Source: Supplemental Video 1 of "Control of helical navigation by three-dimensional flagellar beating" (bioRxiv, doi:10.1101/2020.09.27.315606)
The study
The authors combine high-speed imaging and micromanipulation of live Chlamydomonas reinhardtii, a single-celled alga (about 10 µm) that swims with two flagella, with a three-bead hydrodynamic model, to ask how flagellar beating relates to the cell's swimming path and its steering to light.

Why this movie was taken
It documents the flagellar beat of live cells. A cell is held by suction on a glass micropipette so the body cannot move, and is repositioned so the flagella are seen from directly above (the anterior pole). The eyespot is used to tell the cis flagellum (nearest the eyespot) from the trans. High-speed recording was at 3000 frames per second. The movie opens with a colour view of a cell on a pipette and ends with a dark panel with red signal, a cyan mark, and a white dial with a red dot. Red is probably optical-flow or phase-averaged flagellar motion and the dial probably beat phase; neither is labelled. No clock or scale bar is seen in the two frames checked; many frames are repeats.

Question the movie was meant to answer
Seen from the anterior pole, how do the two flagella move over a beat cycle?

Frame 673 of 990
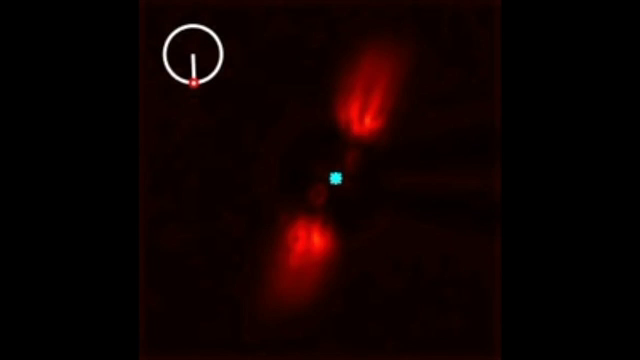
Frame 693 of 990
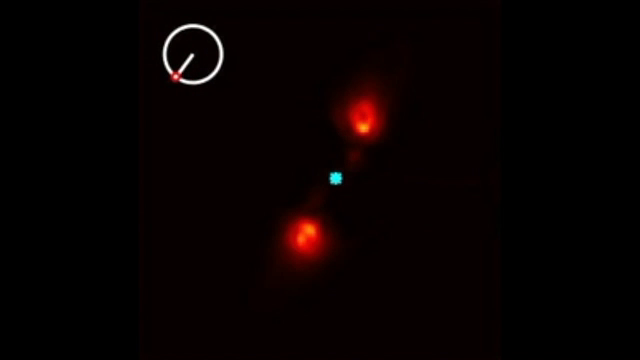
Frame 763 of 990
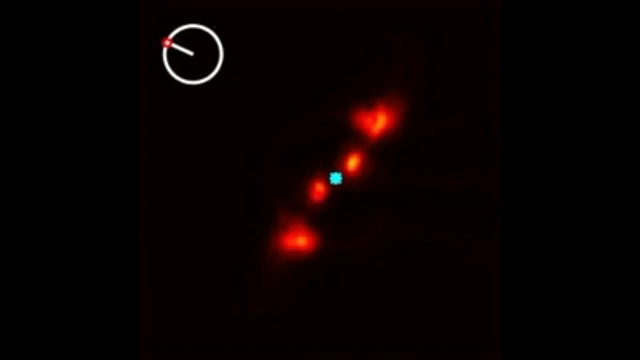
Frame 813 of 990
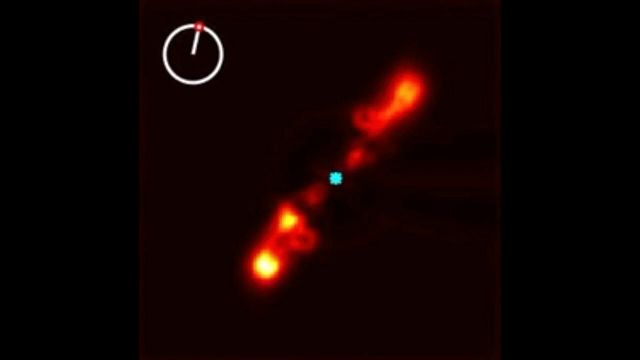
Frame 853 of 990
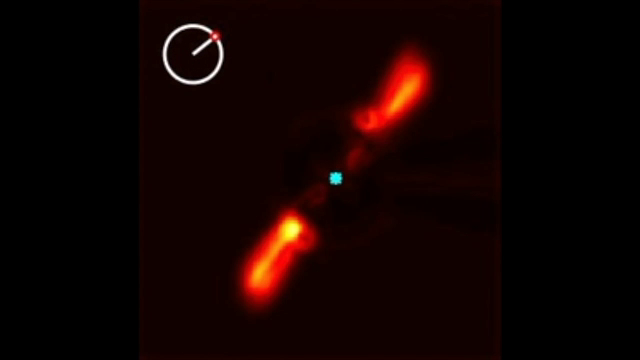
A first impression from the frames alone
The basal part turns clockwise before the outer part in recovery, making an S-shaped, two-fold symmetric figure. At frame 724 both basal spots lie on an axis roughly 20° clockwise of the outer spots (about 41° against 61° from the pipette axis, my estimate from the frames). By frame 803 the outer parts have turned clockwise to about 50°, so the offset shrinks to roughly 10°. The faint basal signal had been near 50° during the power stroke. The sideways component therefore seems to start at the base and travel outward, as a propagating out-of-plane bend would, and the flagellum does not seem to tilt as a rigid rod. The same offset on both sides makes an S across the pole, so both flagella bend with the same handedness. The mechanism (dynein activity with twist, or a skewed basal orientation) is inference.

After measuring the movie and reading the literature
Flagellum bases sit clockwise of outer parts
Seen from the front of one held algal cell, the parts of both flagella nearest the pole lie clockwise of the parts at the cell edge as the recovery stroke begins, which fits the base offset and tilted beat the authors report; whether the base really turns first could not be settled.

A Chlamydomonas cell held on a pipette is viewed from its anterior pole, where both flagella arise. The first reader saw that, as recovery begins, bright spots nearest the pole lie clockwise of the outer spots, and read this as a sideways bend starting at the base and travelling outward.

The timing half of that claim is not established. I folded the raw high-speed frames, four beats of one cell, and measured sideways displacement from a fixed axis. The base appeared to move before the cell-rim portion in 8 of 8 flagellum-beats, by 0.16-0.30 cycle. But the base is near noise for much of the beat. When I planted a base that never turns and is visible only in recovery, 5 of 5 usable runs gave a false lead of 0.15-0.20. A planted true lead of 0.25 was returned in only 3 of 12 runs, at the same values. The authors' averages over about 1000 beats show much smaller leads, about 0.12 and 0.04 cycle, with the order broken in the trans flagellum. The outermost band is not later than the rim in raw frames. The whole-cycle harmonic lag is only 0.05-0.07.

The positional half is real. In the panel cited, basal signal is near 41 deg and outer signal near 60-62 deg in 2 of 2 flagella, matching the reader's estimate. The gap then narrows to about 6 deg (cis) and 13 deg (trans). The panels are averages of optical-flow speed, held about 30 frames each, and the outer spots lie on the bright cell rim, so they are not fixed points on a filament.

The authors already report that the basal bodies are displaced clockwise, best seen by optical flow, and that the beat plane is tilted. Together these can make the S. In a rendered, strictly planar wave tilted by 0.2-0.3 rad, the base sits 20-33 deg clockwise of the rim when the rim is most counter-clockwise; a rigidly swinging flagellum gives 5-11 deg. The match is imperfect: the model overstates the basal swing, predicts an outer delay not seen in raw frames, and uses an illustrative waveform.

So an out-of-plane bend is neither needed nor excluded; depth-resolved tracing is required. Dynein or twist causes are untested. The paper prints these panels (Fig. 2e) and the offset, but gives no timing along the flagellum. The nearest paper, its published version, keeps the offset and tilt. The other movie is a simulation, and other cells were seen only as stills. What remains is a suggestive, one-cell hint.

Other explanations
1. Static basal offset with visibility onset (the base is faint until recovery), about 10% as the whole story. For: its null alone produces leads of 0.15-0.20; p is nearly constant at phase 0.45-0.70. Against: raw leads reach 0.27-0.29, above 0 of 12 static-null runs at 0.22 or more; basal p moves 4-5 px even in the averaged panels.
2. Out-of-plane or torsional bend from the base, about 10-12%. For: basal-middle-rim order in raw half-rises of both flagella. Against: order broken in trans panels, outer band not late, and a tilted flat beat predicts the same kind of picture; one projection has no depth.
3. Rigid tilt of the whole flagellum: disfavoured by the 20-deg offset (model 5-11 deg), but NOT excluded by timing, because the visibility-limited rigid null gives leads up to 0.19.
4. Imaging only: outer spots lie on the bright cell rim and the gap over the dark body, so contrast breaks the filament into spots. This shapes the picture but does not create a clockwise offset on both sides.
5. Pole mis-marking: midpoint within about 2 px; can explain cis-trans differences only.

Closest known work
PMC7617974 (opened by word search) is nearest: the published version. Same: small basal-body offset, tilted non-planar beat, 'screwing motion'; it cites isolated axonemes sharing a torsional signature. Left over: a base-to-rim delay, which my controls do not establish.
Also opened by word search: PMC12053360 (uniflagellate rotation attributed to 3D waveform), PMC9592896 (calls the beat almost planar), PMC8048621 (torsion physics), PMC4924999 (curvature model), PMC4888484 (basal-body symmetry). None of the passages read gives timing of sideways motion along the flagellum.
Not opened: PMC11098555, PMC8323821, PMC7616094.

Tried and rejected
- My first claim of a secure 0.27-0.29-cycle lead: withdrawn to suggestive after a check.
- Frames 693-813 as a time series: repeated panels.
- Pure radial sliding along one offset line: fitted lines disagree (64 vs 48 deg) and p changes with phase.
- Phase of the first harmonic as lag: basal signal near noise for half the cycle.
- First planar-model run: different weighting; replaced by a check.
- Measuring other cells: only low-resolution stills with the pole under the cyan mark.

